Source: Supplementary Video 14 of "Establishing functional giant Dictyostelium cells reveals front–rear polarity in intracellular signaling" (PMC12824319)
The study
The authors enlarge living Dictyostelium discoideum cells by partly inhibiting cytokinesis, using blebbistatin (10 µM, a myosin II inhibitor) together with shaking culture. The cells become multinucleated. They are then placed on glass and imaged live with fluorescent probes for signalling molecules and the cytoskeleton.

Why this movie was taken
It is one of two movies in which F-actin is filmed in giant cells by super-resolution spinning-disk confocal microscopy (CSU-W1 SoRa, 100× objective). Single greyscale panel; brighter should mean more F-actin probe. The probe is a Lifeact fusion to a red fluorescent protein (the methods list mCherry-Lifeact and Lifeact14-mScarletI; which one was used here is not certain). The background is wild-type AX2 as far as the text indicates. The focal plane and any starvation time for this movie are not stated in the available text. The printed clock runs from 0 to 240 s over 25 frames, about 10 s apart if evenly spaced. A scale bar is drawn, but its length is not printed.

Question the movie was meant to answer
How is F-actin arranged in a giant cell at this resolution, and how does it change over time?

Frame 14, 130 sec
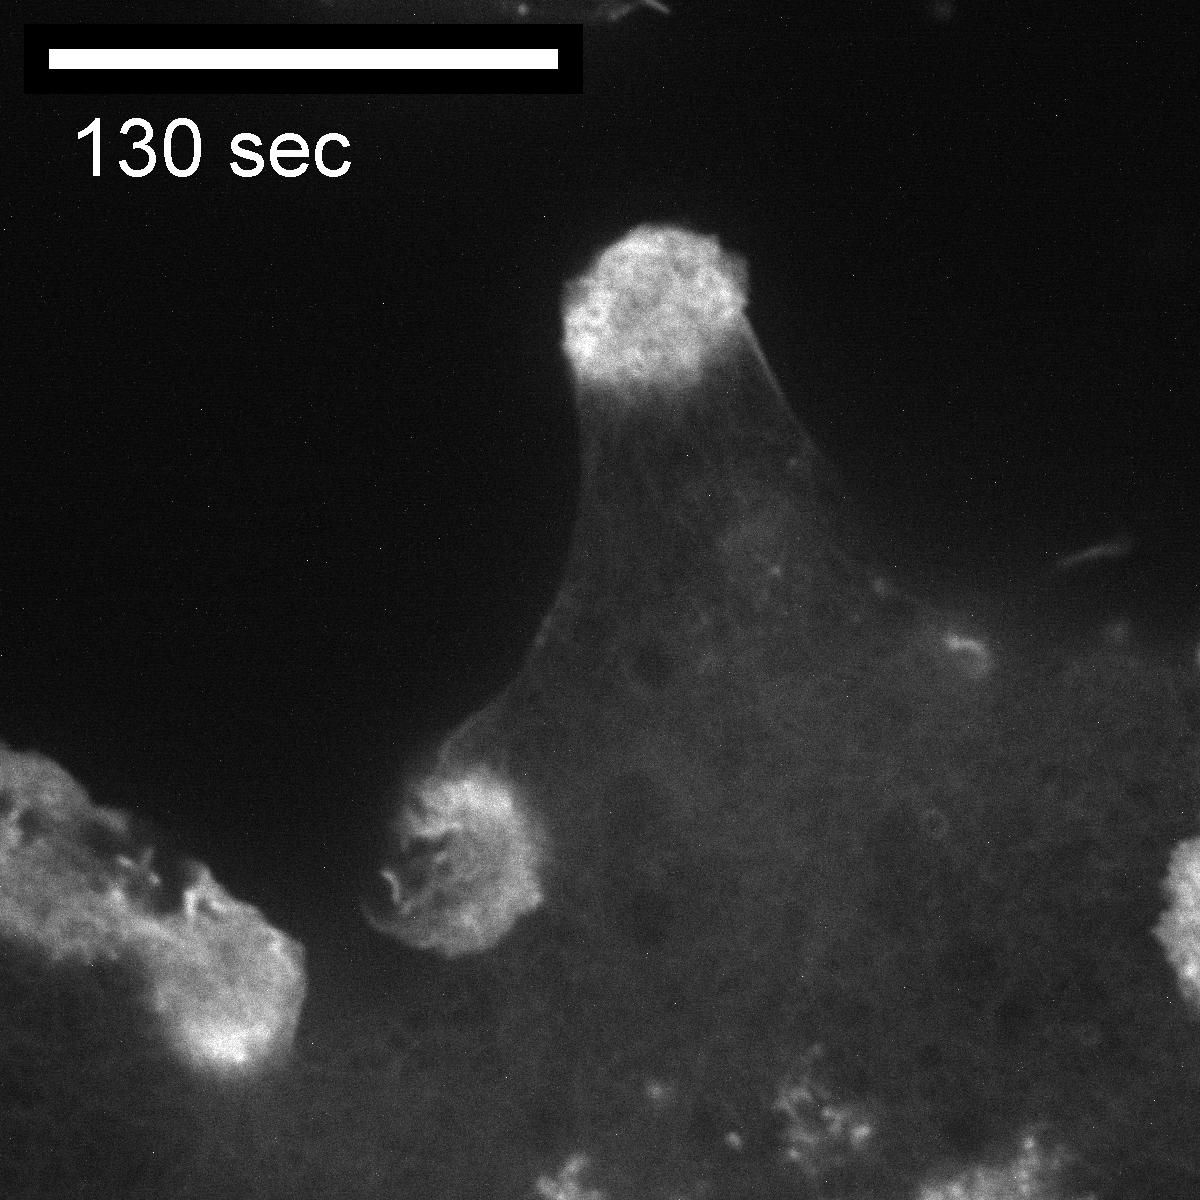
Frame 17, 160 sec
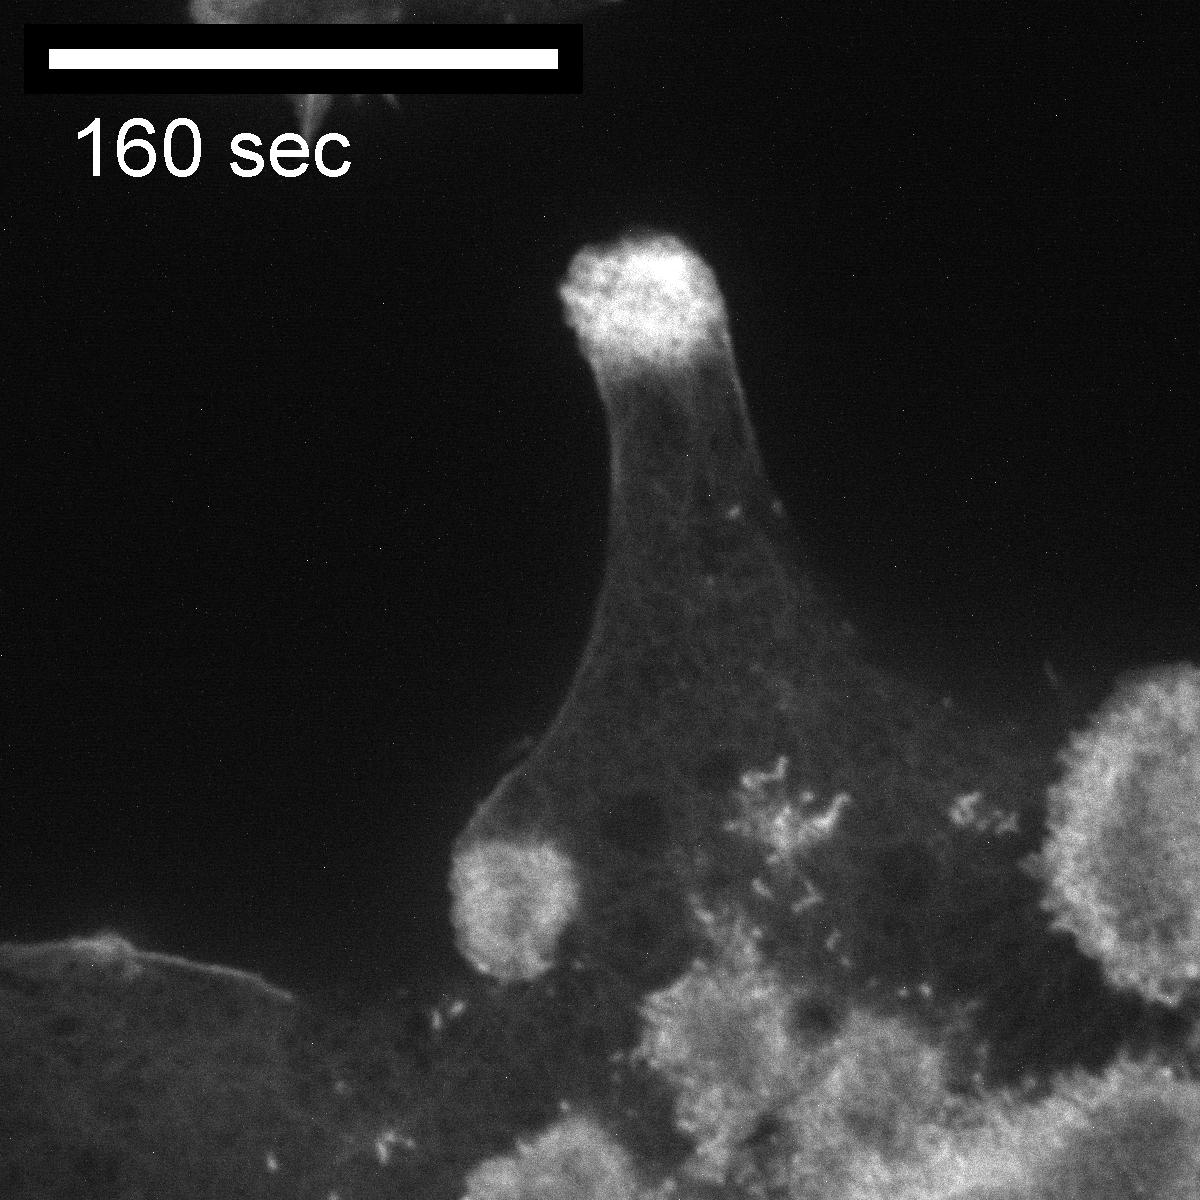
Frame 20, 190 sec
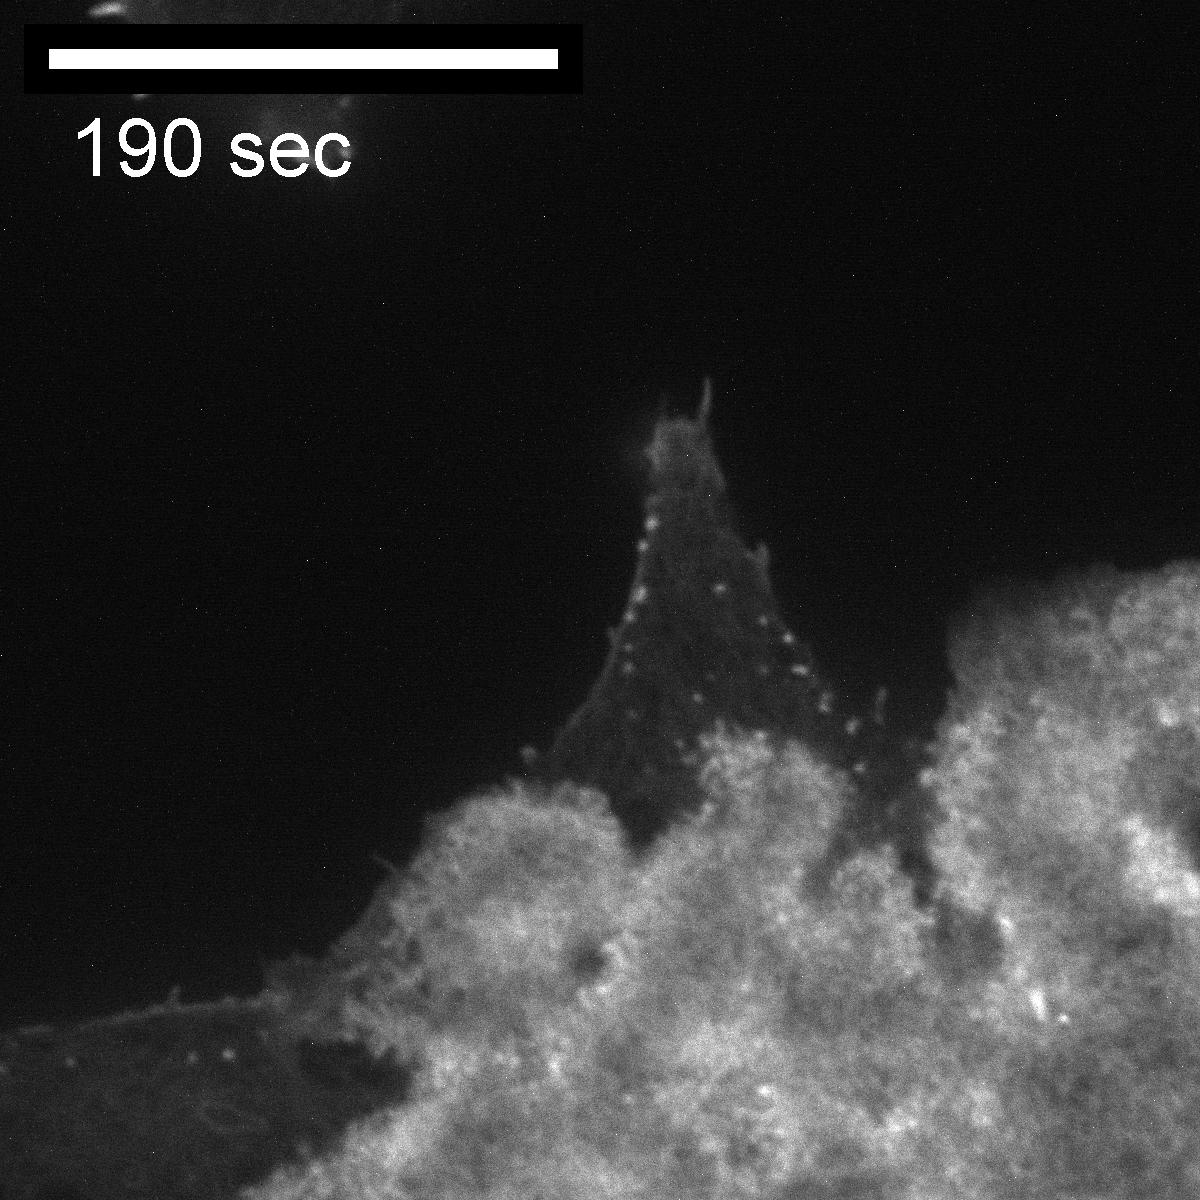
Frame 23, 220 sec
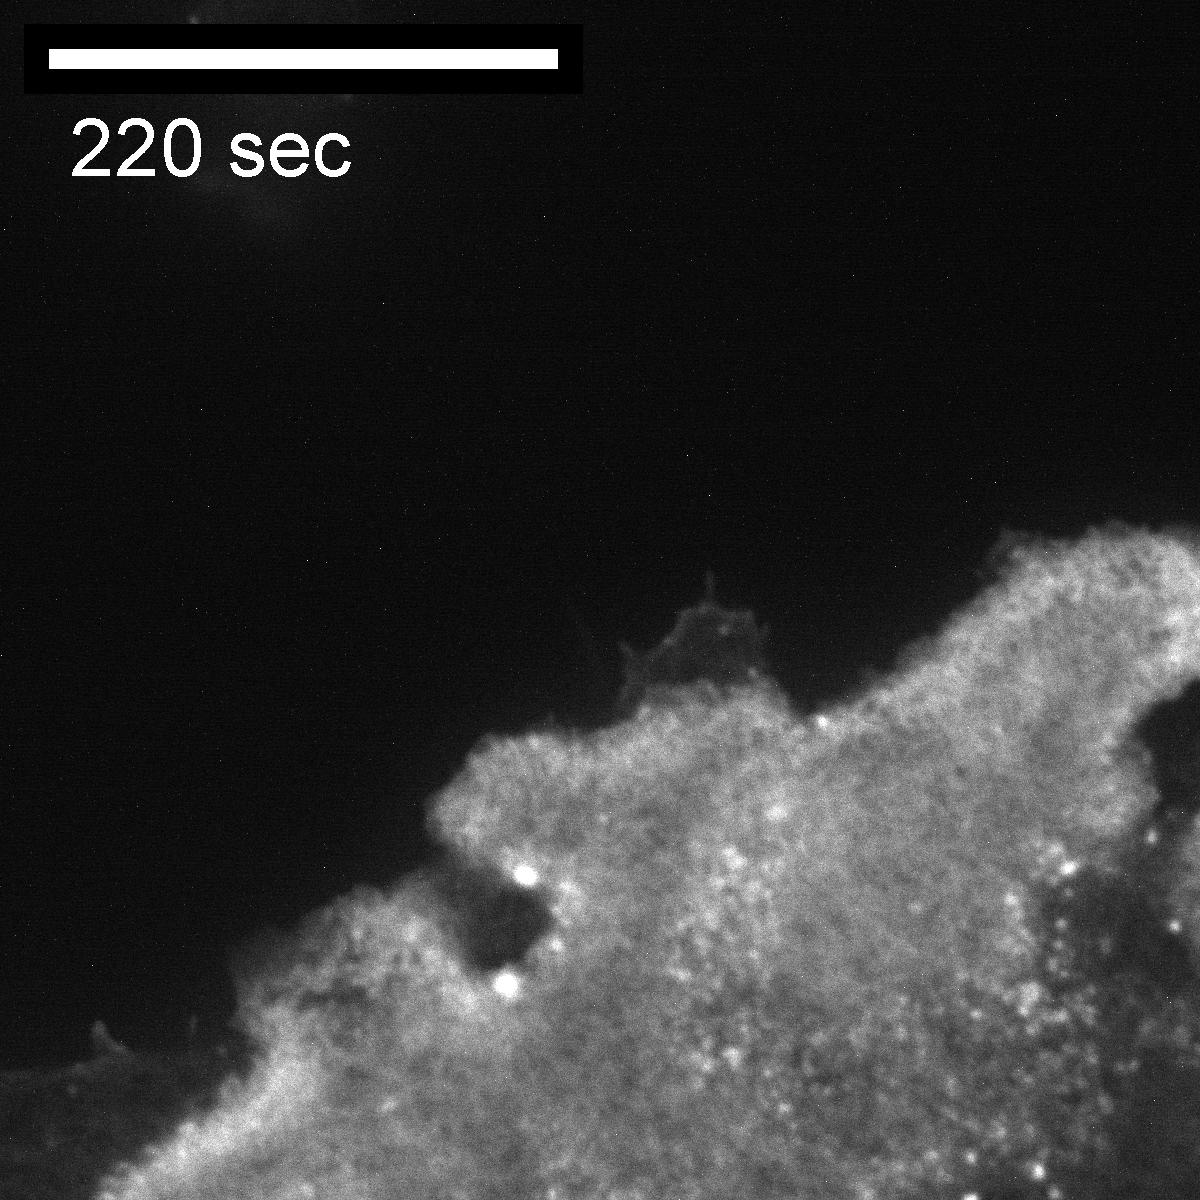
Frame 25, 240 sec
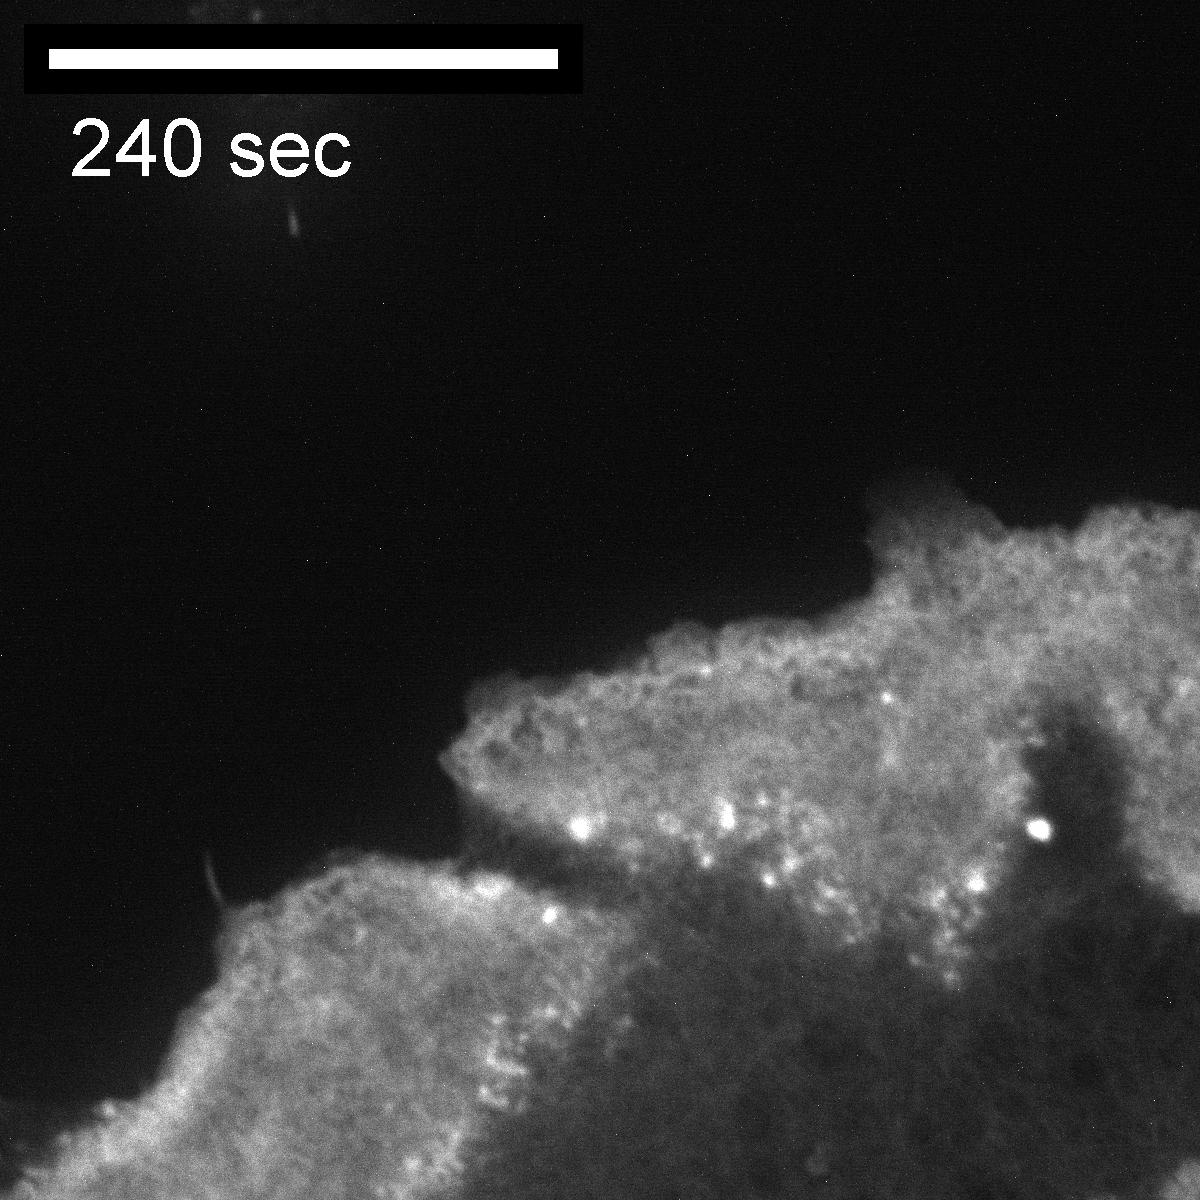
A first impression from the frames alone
Sharp holes open within about 10 s in dense F-actin and one breaks through to the margin: possible dewetting-like apertures or local detachment. Seen: a right-hand dark area is present by 190-200 s. The disc hole appears by 210 s in cortex that was dense, with a bright spot nearby, at 200 s. It opens to the free edge by 220 s with intense bodies at its rim. These holes are rounder and sharper than the punctate clearing elsewhere. Established: endothelial cells with reduced RhoA contractility can open transcellular apertures described as cellular dewetting. Inference: a very flat giant cell made with a myosin II inhibitor might do something similar, or its ventral membrane might lift locally. Faint cortex across the later gap means a through-hole is not shown, and an open cup or vacuole pressing on the cortex remains possible.

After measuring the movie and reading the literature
Actin sheet gap, not a hole through the cell
In one giant amoeba, a round dark gap opens within about ten seconds in the dense actin sheet and breaks to the cell edge, but its brightness matches actin-poor cell rather than empty glass, so it is more likely local clearing of an actin wave than a hole through the cell; a second gap at the frame edge stays unresolved.

No channel here shows membrane, cell volume, depth or adhesion, so a through-hole or a lifted membrane could not be tested directly. What follows rests on brightness and timing in one cell.

This giant Dictyostelium cell repeatedly covers its imaged surface with a dense F-actin sheet and clears it again. The first reader noticed two dark holes late in the movie and asked whether the cell was being pierced, as in endothelial dewetting, or was lifting.

The holes are real gaps in the actin signal (2 in 1 cell). The left area is dense at 200 s; at 210 s it has a round gap 2.1-2.5 µm wide, and signal in the same place falls from 153 to 62. By 220 s it opens to the free edge with bright bodies at its rim; by 240 s a dim cleft separates two lobes. The right gap is cut by the frame edge. Drift, focus and repeated frames do not explain them.

A through-hole is unlikely for the left gap. A haze model fitted to pixels outside the cell predicts what an empty hole would show. In 32 variants the left gap and its cleft exceed this by 11-17; actin-poor cell exceeds it by 11-20 and empty outside pixels stay within about 4. The right gap begins at 16 but falls to 9.6, between the two references, so it is unresolved. Against the method, a 1 µm² gap reads nearly empty; and out-of-focus cell could mimic actin-poor cell.

Timing favours wave clearing. Dense area peaks at 210 s, when the left gap appears, then falls from 672 to 506 µm², while actin-poor area grows from 148 to 363 µm² and empty area does not grow. An earlier cycle at 60-90 s also shows a sharp-edged clearing. The cause of the clearing, and any role of blebbistatin, are untested. The event does not repeat: 0 of 2 other movies shows it; Video 15 has one irregular gap, also at cell level, and Video 13 is too coarse.

The paper does not report it in the parts read. Supplementary Fig. 15a stops at 90 s; the text mentions meshes and large actin regions; Fig. 7 and Supplementary Fig. 14 show no such gap. The nearest paper opened, PMC3199247, already describes Dictyostelium actin waves that retract, split, fuse and form toroids. Endothelial tunnels have an actomyosin cable, not seen here.

What is left as new is one round gap that opens outward before a front splits.

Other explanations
(1) Through-hole or dewetting: about 4% left, 15% right. For: round, fast; the right gap falls to 9.6 above empty and its corner remnant to 2.2 (uninformative at that size). Against: left 11-17 above empty in all 32 variants; separate bright bodies rather than a continuous rim cable. (2) Macropinocytic cup or organelle displacing cortex: about 11% left, 10% right. For: 2-2.5 µm, round, bright rim bodies; dark round bodies are visible in actin-poor cell. Against, left: floor not darker than actin-poor cell; opens to the margin instead of closing. (3) Ventral membrane lifting out of focus: about 10% left, 25% right. For: out-of-focus signal could mimic actin-poor cell; right floor intermediate. Against: rims not blurred. The floor test cannot exclude this. (4) Drift, focus, bleaching, spliced frames: under 1%.

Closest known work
Nearest: PMC3199247 (opened by passages): Dictyostelium actin waves separate two cortical actin states, expand or retract, split into two or fuse, and form toroid-like structures. Same: switching of cortical actin and splitting. Differs: recovery from latrunculin; no round gap breaking to the margin in the passages read. What is left as new: one round gap inside a dense sheet that opens to the free edge, in one cell. PMC2851664 (opened by passages): waves change direction and lose actin at the back; small actin patches coincide with clathrin. PMC8942472 (opened by passages): electrofused giant cells with many basal waves; collisions turn rather than cross; waves on ridges dissipate. PMC5490010 (opened by passages): endothelial tunnels after RhoA inhibition, real through-holes with an actomyosin cable; here neither is shown. PMC7616836 (opened by passages): macropinocytic cups, for rival 2. PMC2645504 (listing only): cytofission model.

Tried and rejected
Comparing hole darkness with plain background: rejected, glare from the sheet lifts a small hole. Per-frame haze fit with six widths: unstable weights and leaking masks at 220-240 s; replaced by a pooled fit and 32 variants. The haze model fails for gaps near 1 µm² (reads 1.6), so the 230 s right remnant (1.5 µm²) is uninformative; and it assumes the signal beyond the right frame edge. Automatic gap search: finds the 210 s left gap, but also filling gaps in V14 and mostly texture in V15, so no count was taken from it. Bright bodies at sheet margins: 11 of 12 within 1 µm at 220 s (that band is 28% of the sheet) and 11 of 13 at 70 s (48%), but 0 of 4 at 190 s and 3 of 6 at 210 s; not a constant feature.

